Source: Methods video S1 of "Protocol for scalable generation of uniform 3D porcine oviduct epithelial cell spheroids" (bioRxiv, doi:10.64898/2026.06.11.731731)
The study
The authors isolate primary secretory and ciliated epithelial cells from the isthmus of oviducts of pre-pubertal gilts, dissociate them into small clusters and single cells, and force them to aggregate in microwell plates (AggreWell 400) for 48 h. The spheroids are intended for uses such as sperm co-incubation.

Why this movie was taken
It is a live check of a freshly harvested spheroid, before any fixation or staining. It is a single-panel, label-free greyscale brightfield movie at 630X, described as real time; there are no fluorescent markers and no sperm are mentioned. The frames show part of one cell mass and its edge against clear medium. There are 353 frames; frame interval and total duration are not stated, and no clock or scale bar is visible in the frames supplied. Which of the two culture media (DMEM/F12 with 10% FBS, or a specialised Incubation Medium) was used for this spheroid is not stated.

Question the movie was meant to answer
What do the cells at the surface of a live spheroid look like, and is there any ciliary activity there; if so, where and of what kind?

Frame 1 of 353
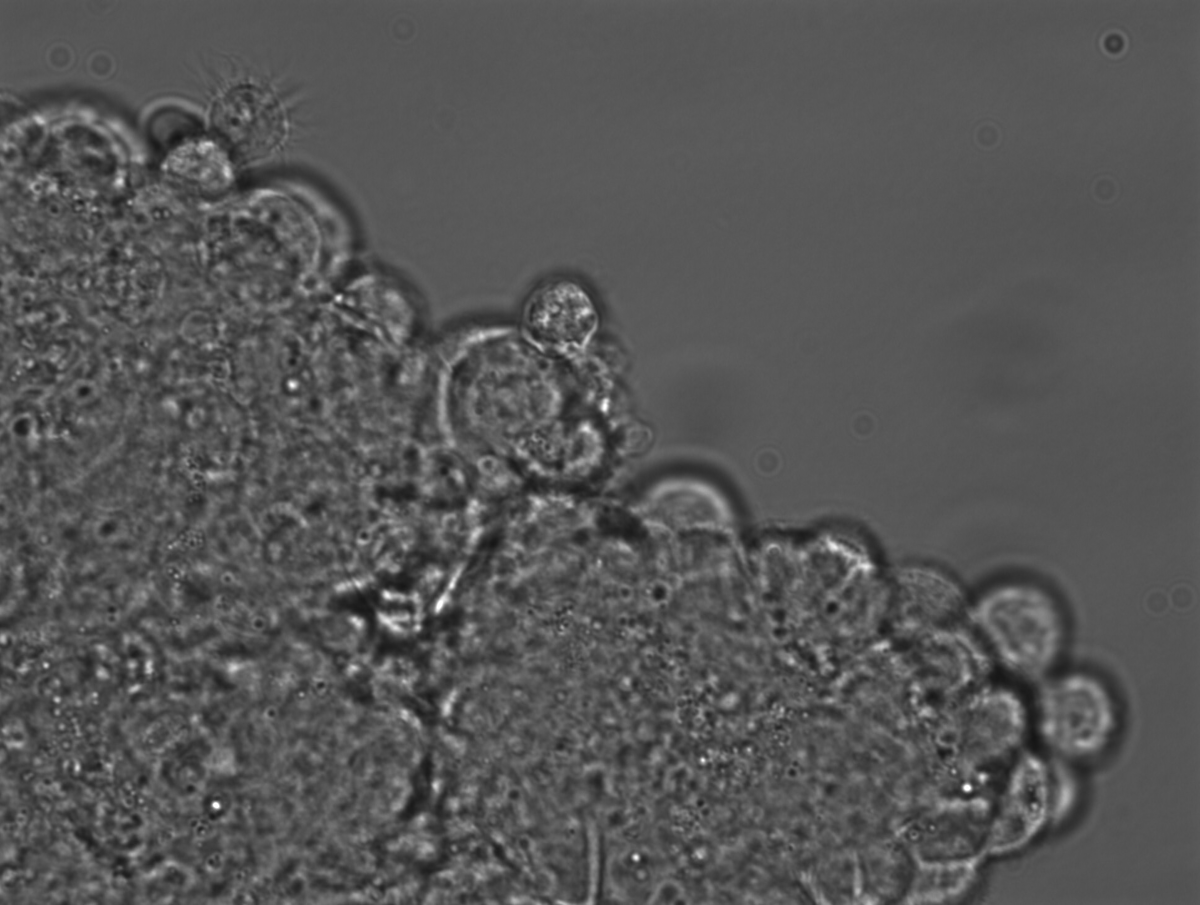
The isthmus epithelium of the pig oviduct has two main cell types: secretory cells, which condition the luminal fluid, and multiciliated cells, whose apical tufts of motile cilia beat by dynein-driven sliding of axonemal microtubules and help move fluid and gametes. Dissociation strips these cells of their neighbours and polarity. During 48 h of forced aggregation they must re-adhere, and if they repolarise with the apical side outward, the cilia should face the medium, where sperm could meet them. The movie tests whether that happened and whether any cilia are still beating.

The cells have formed a cohesive, granular mass, but a deep cleft separates two lobes, probably clusters that have not fully merged. Many surface cells bulge as smooth domes, and a few nearly spherical ones sit loosely on the margin, so the outer layer is not a flat, sealed epithelium. These could be weakly integrated, blebbing or dying cells.

One rounded cell on the upper lobe bears fine hair-like projections around its outline. They could be cilia seen with the apical face toward us, or filopodia or retraction fibres. A serrated border on one cell of the lower lobe may be a short ciliary fringe. A single frame cannot show beating, so motion must decide.

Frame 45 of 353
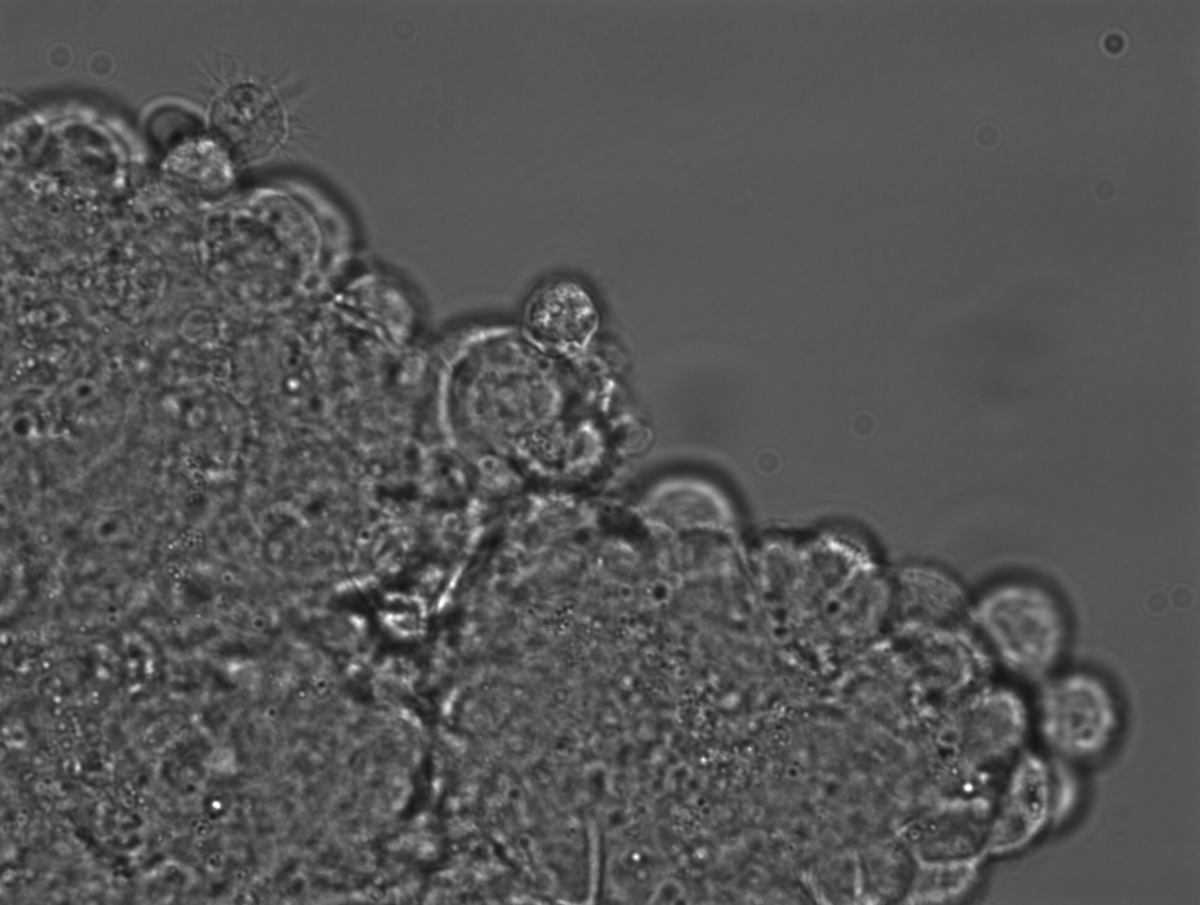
The spheroid carries beating structures, almost certainly motile cilia, at several separate places. On the lower lobe's margin, the groove between the serrated cell and the domed cell beside it brightens and darkens about once every 3.2 frames, and the base of that dome keeps the same rhythm. A fast, regular cycle fixed in place fits a ciliary tuft; blebbing or drift would not repeat so steadily. The serrated border and the flat shoulder next to it also change from frame to frame, far more than the cell interiors, so they are probably ciliated too.

The hairs on the upper-lobe cell take new angles on almost every frame while its body stays put, which favours motile cilia over filopodia or retraction fibres. At the cleft mouth, the large rounded cell's free margin jumps irregularly between hazy and bright states. It holds each for several frames, too slow for a beat, so it may be loose material rocked by cilia or fluid.

Inside the cleft, the bright, ladder-like strands bow and stretch one way, fastest at first, and have almost settled by frame 45. That resembles mechanical relaxation, perhaps of a strained contact, rather than beating. The far domes stay still.

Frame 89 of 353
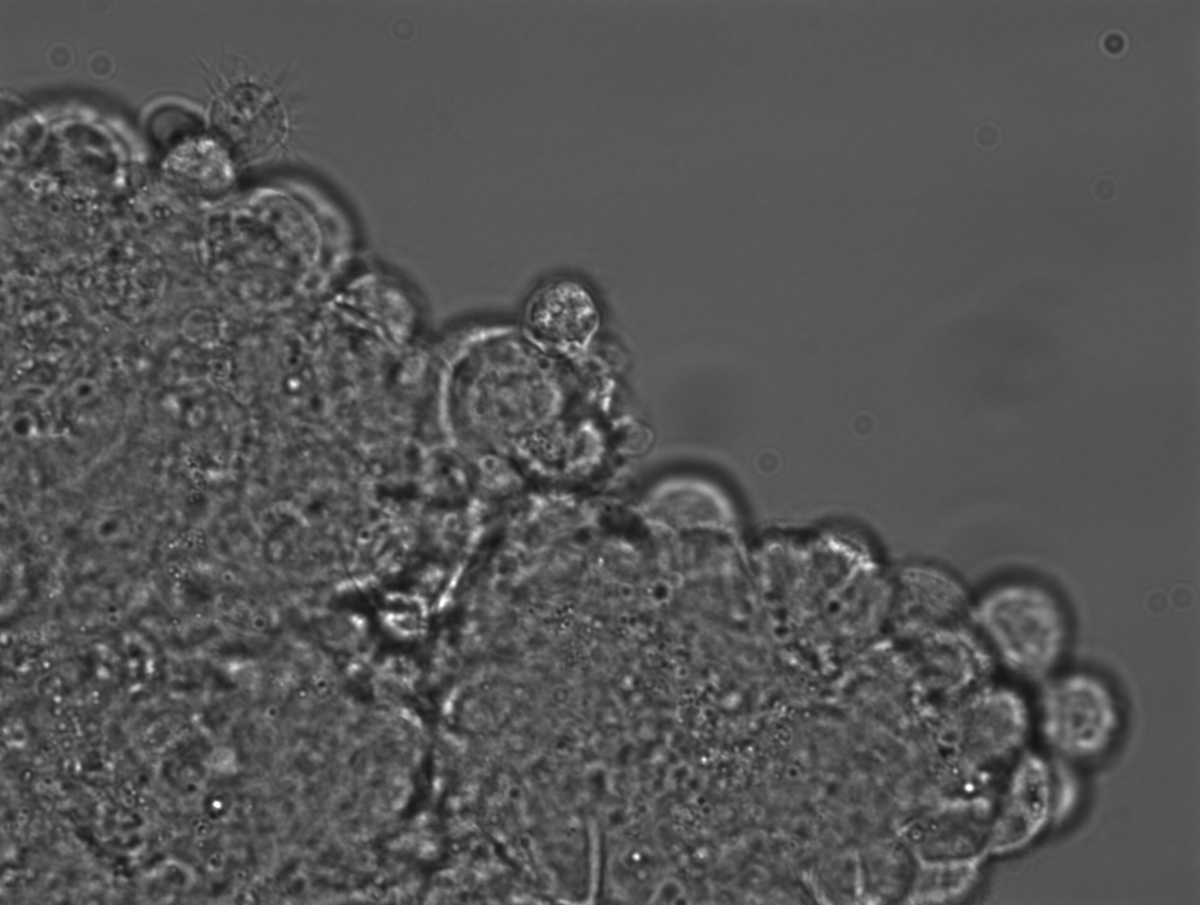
The lower lobe's cilia beat steadily through this interval. The groove beside the serrated cell cycles about every 3.0 frames, and this single rhythm makes up most of its fluctuation. Neighbouring points within it peak one after another, passing through nearly a full cycle over about a third of a cell's width. Cilia sweeping as a tuft, or beating in sequence as a small local wave, would both do this. With only three samples per cycle, the direction is ambiguous, and a faster beat could be disguised as this one.

The flat shoulder on the other side of the serrated cell cycles faster, about every 2.6 frames, so the two patches are not locked together. The serrated teeth keep their places but flicker well above the cell interiors, while fine hair-like lines change angle in the halo outside them. This makes a ciliary fringe more likely than a still, folded membrane.

The upper-lobe cell's hairs keep changing angle between consecutive frames around a fixed body. The cleft strands have stopped moving, the two lobes do not merge further, and no surface cell spreads or detaches. Adhesion is therefore stable while the cilia work.

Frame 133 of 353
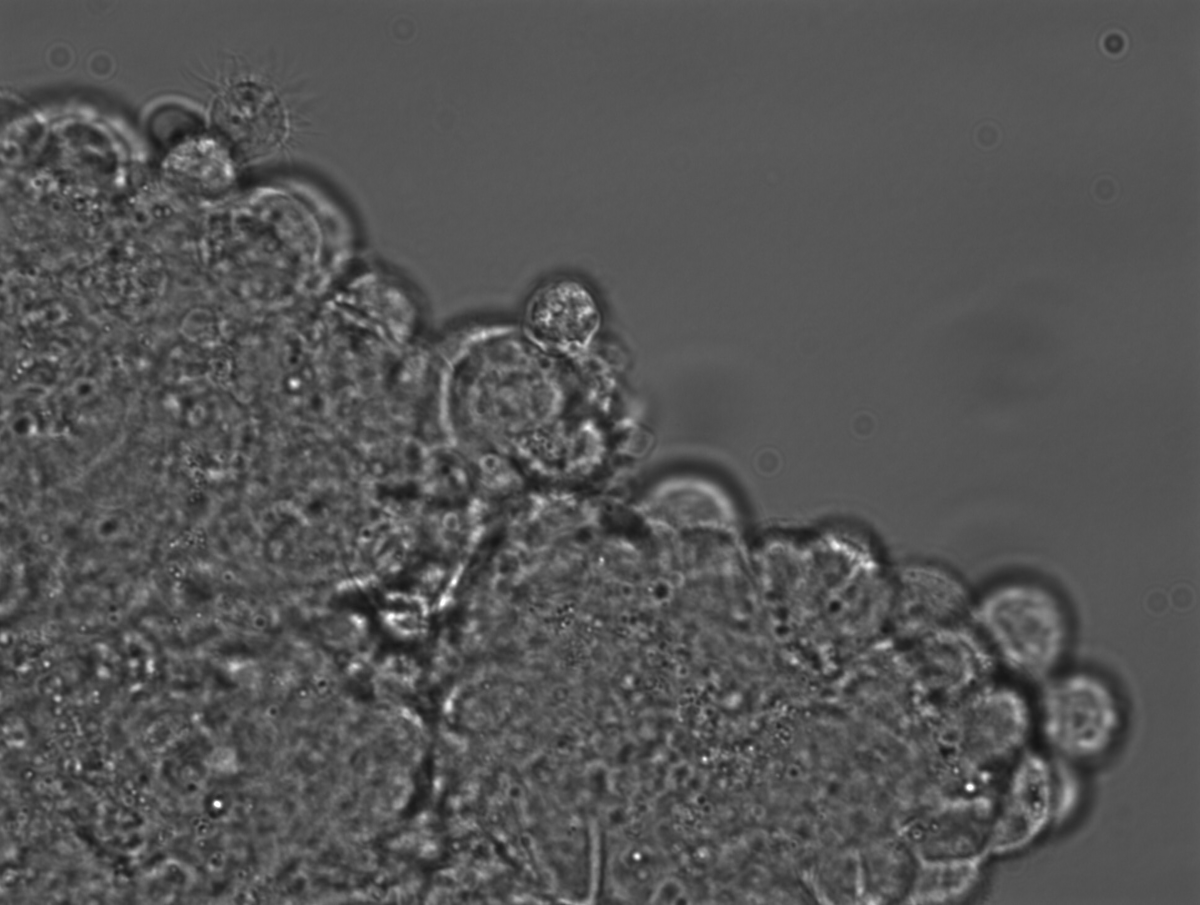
The lower lobe's ciliated patches keep separate rhythms. The groove beside the serrated cell and the base of the adjacent dome share a cycle of about 3.0 frames, whereas the flat shoulder repeats about every 2.4. Cilia therefore seem coordinated within a tuft but not between patches, as expected if they sit on cells that re-aggregated without a common polarity. The smooth far domes show no change above the clear medium, so activity is patchy, as it would be with ciliated cells scattered among non-ciliated ones.

At the cleft mouth, the large rounded cell's free margin keeps jumping between crisp and hazy states while the cell body and its nucleus-like centre stay fixed. These irregular switches are much slower than the lower lobe's beat and fit a tethered body rocked in and out of focus. The bleb below behaves differently: it is slowly displaced toward the lower lobe and becomes more angular, a one-way change that suggests it is pushed or remodelled.

The upper-lobe cell's hairs still change angle from frame to frame. A tiny particle near the cleft mouth wanders irregularly without being swept away, so there is no sign of strong flow there. The fixed rings are probably dirt in the optics.

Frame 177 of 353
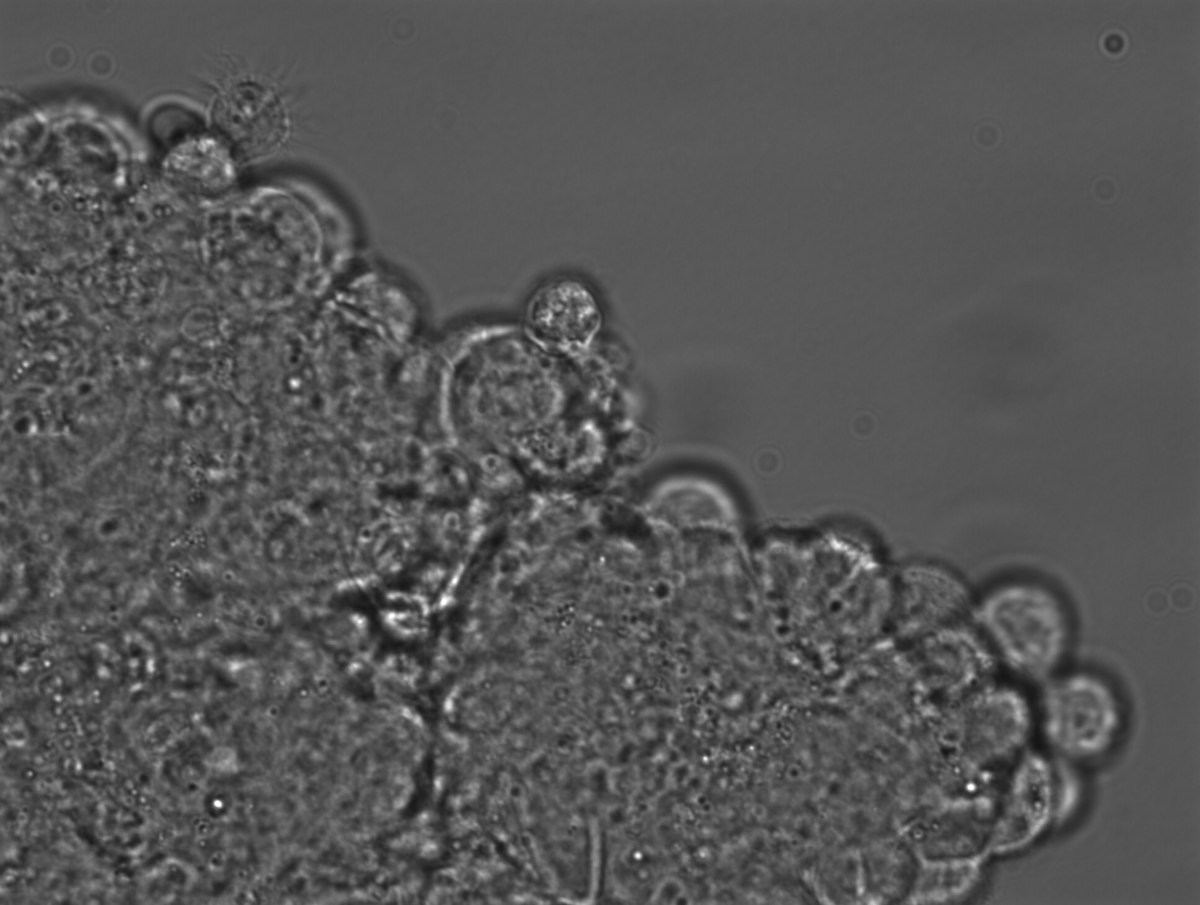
The cilia keep beating while the spheroid keeps its architecture. The groove beside the serrated cell now cycles about every 2.9 frames, with neighbouring points peaking in the same order as before, and the shoulder stays faster at about 2.4. The pattern recurs in the same places, as expected for cilia anchored by basal bodies, whereas suspended debris would wander. The serrated teeth hold their positions but keep flickering, so that cell is probably ciliated as well.

At the cleft mouth, the large rounded cell's margin holds its hazy state for longer stretches, about ten frames at a time, before snapping back. Such uneven pauses do not look like a beat; a loose body pushed by cilia or fluid is more likely. The bleb below goes on changing slowly, settling toward the lower lobe and losing its sharp angles, so this part of the margin is being remodelled rather than only jostled.

The upper-lobe cell's hairs still change angle between consecutive frames, with no shared rhythm. Granules within both lobes hold their positions, so none of this is the whole mass shaking. In other work, oviduct explants beat at about 8 Hz (PMC6011509); the rate here cannot be given in hertz because the frame interval is unknown.

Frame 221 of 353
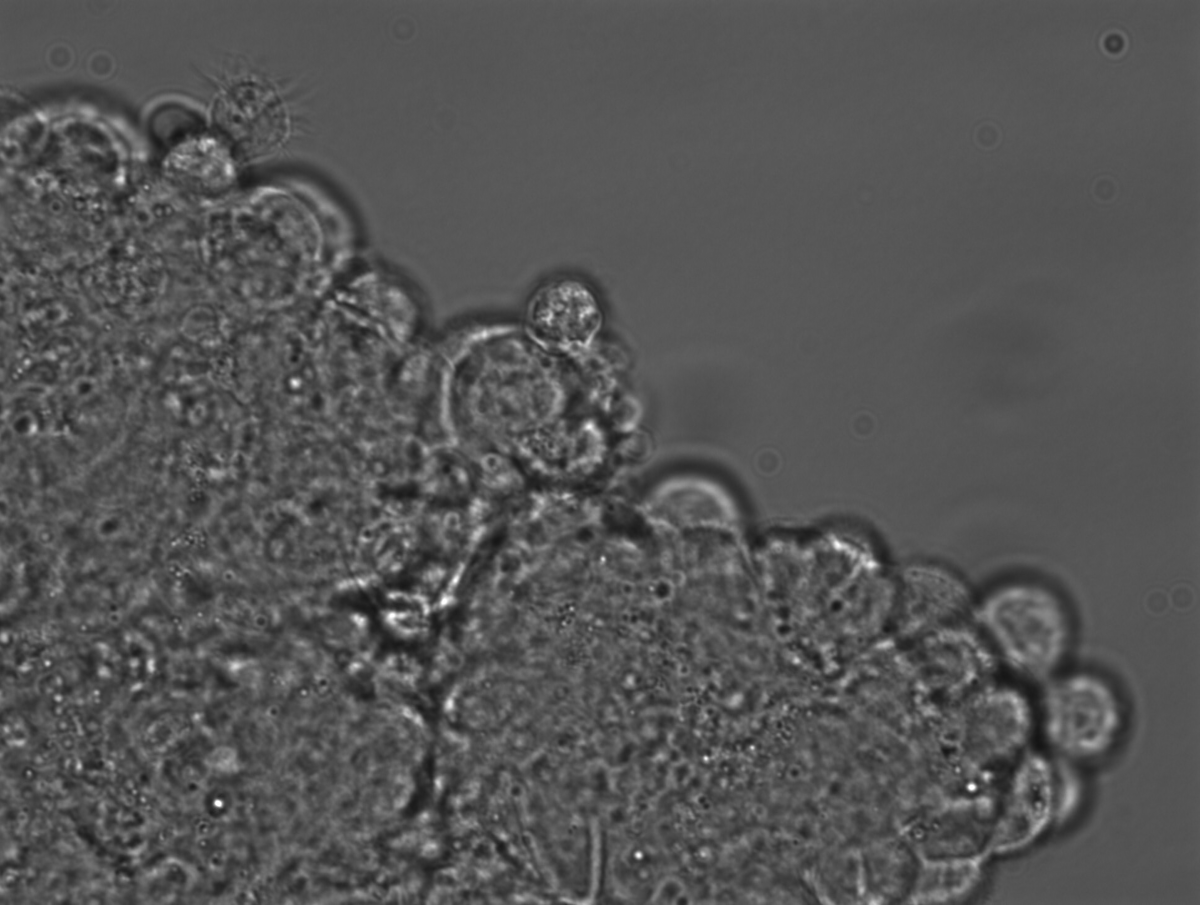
The lower lobe's ciliary rhythm quickens slightly: the groove beside the serrated cell and the dome base now cycle together about every 2.7 frames, against 3.2 at the start. A rate that shifts in a shared patch while the cell interiors stay still is what living, dynein-driven cilia could produce. The cause of the shift cannot be read here. The shoulder repeats about every 2.5 frames, still on its own rhythm, and the upper-lobe cell's hairs keep changing angle around a steady body.

The main new event is at the cleft mouth. Above the existing bleb, the large rounded cell's margin begins to show a curved, bead-like outline, and by frame 221 a rounded body partly encloses a darker centre. It still swings between bright and hazy, but the outline is new. A second bleb or vesicle may be swelling from the margin, or a loose body may be turning into focus. The bleb below has become smooth and round after its angular phase.

The far domes show neither beating nor swelling, and cell contacts hold.

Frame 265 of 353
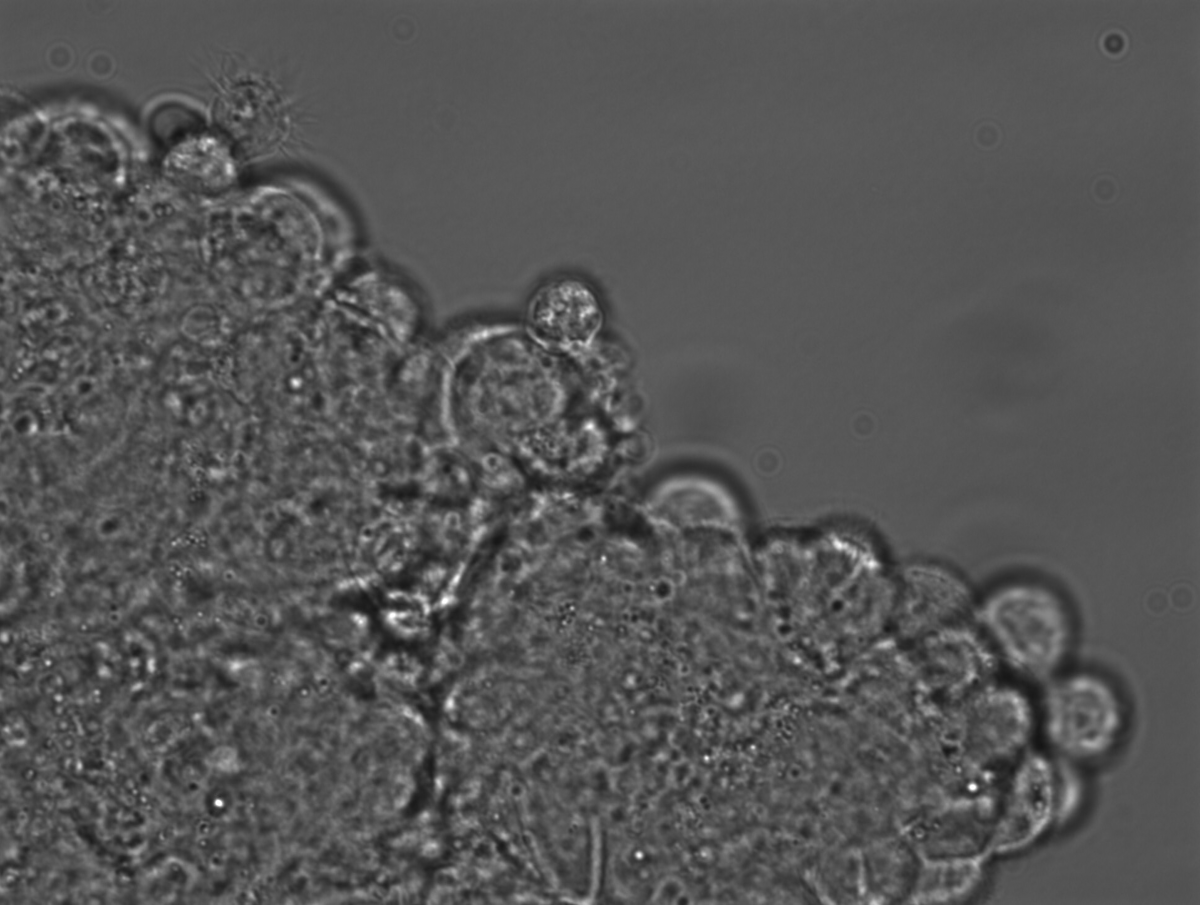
A rounded body now stands out at the cleft mouth. On the large cell's free margin, the curved outline seen earlier becomes a persistent dome with a dark centre from about frame 250, beside the older bleb. The margin still alternates between bright and dull, but the outline no longer disappears. This one-way change favours a swelling bleb or vesicle, as in membrane stress, secretion or early death. A body rolling slowly into focus could look similar.

The lower lobe's patches come close to a common rate: the groove, the dome base, the serrated border and the shoulder all cycle about every 2.8 frames. The groove's neighbouring points still peak in order. Similar rates could mean weak coupling through the fluid, or simply chance, because the shoulder's rhythm is broad.

The hair-bearing cell on the upper lobe does nothing new. Its hairs change angle from frame to frame, and the pattern over its face ripples just as quickly, as cilia on the face toward us would make it do. The body stays as sharp as before and moves with the cell beneath it, so it is not visibly tilting or detaching.

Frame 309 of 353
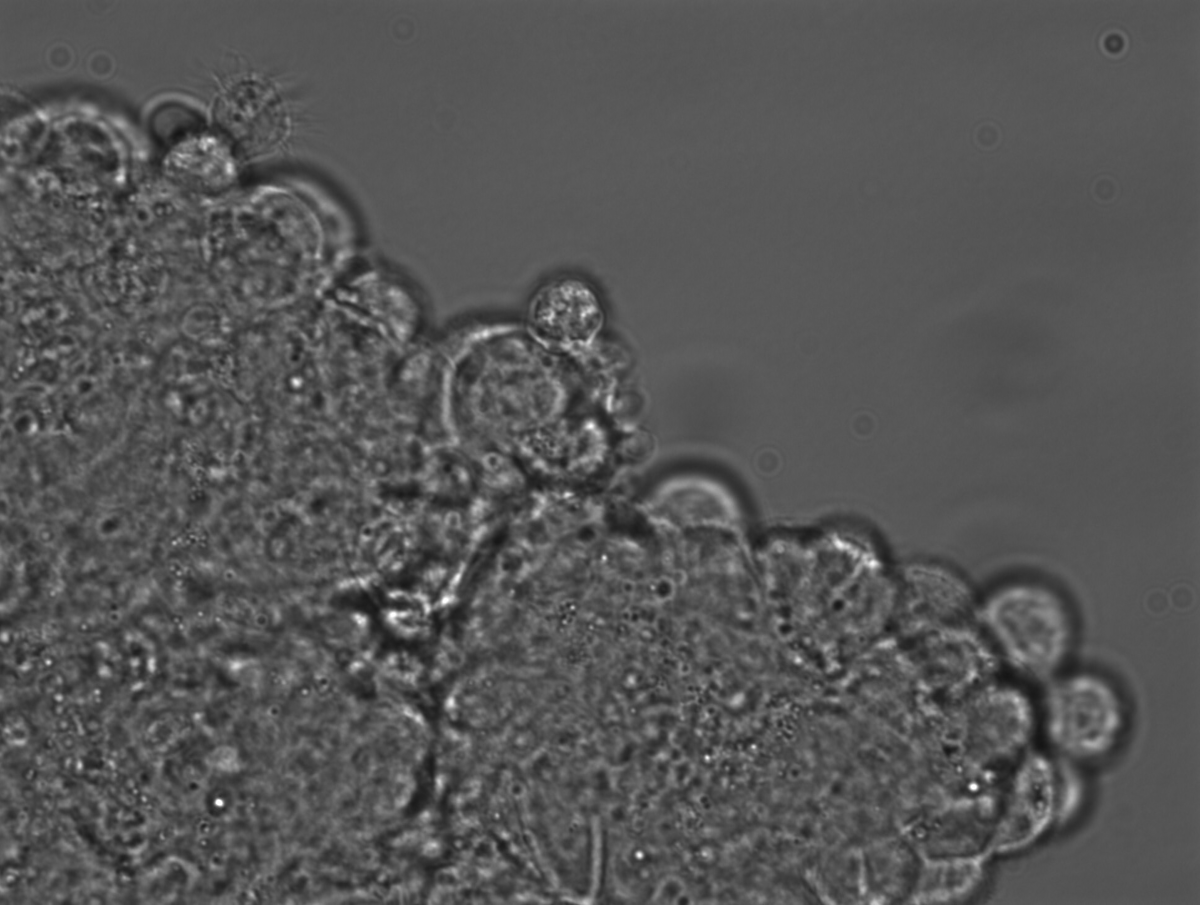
The rounded body on the large cell's free margin persists through the interval and becomes clearer, with a curved outer edge and a dark centre, about half as wide as the hair-bearing cell. Bright patches at its base and inner side still come and go, so it is probably a tethered bleb or vesicle that is also being rocked. Its persistence argues against a mere passing flicker. Whether it is secretory, stressed or dying membrane cannot be told without markers.

The lower lobe's cilia hold their pace: the groove beside the serrated cell and the dome base cycle about every 2.8 frames, with the serrated border and the shoulder close to that. Keeping this rate over many beats indicates that the cells still supply ATP to the axonemes.

The upper-lobe cell's hairs continue to change angle on nearly every frame, and the rippling over its face is equally brief. The cell shows no lasting change of outline or focus and stays on its supporting neighbour. Its activity is therefore ciliary motion on a steady cell, with asynchronous strokes that give no common rhythm. The far domes and cell contacts hold.

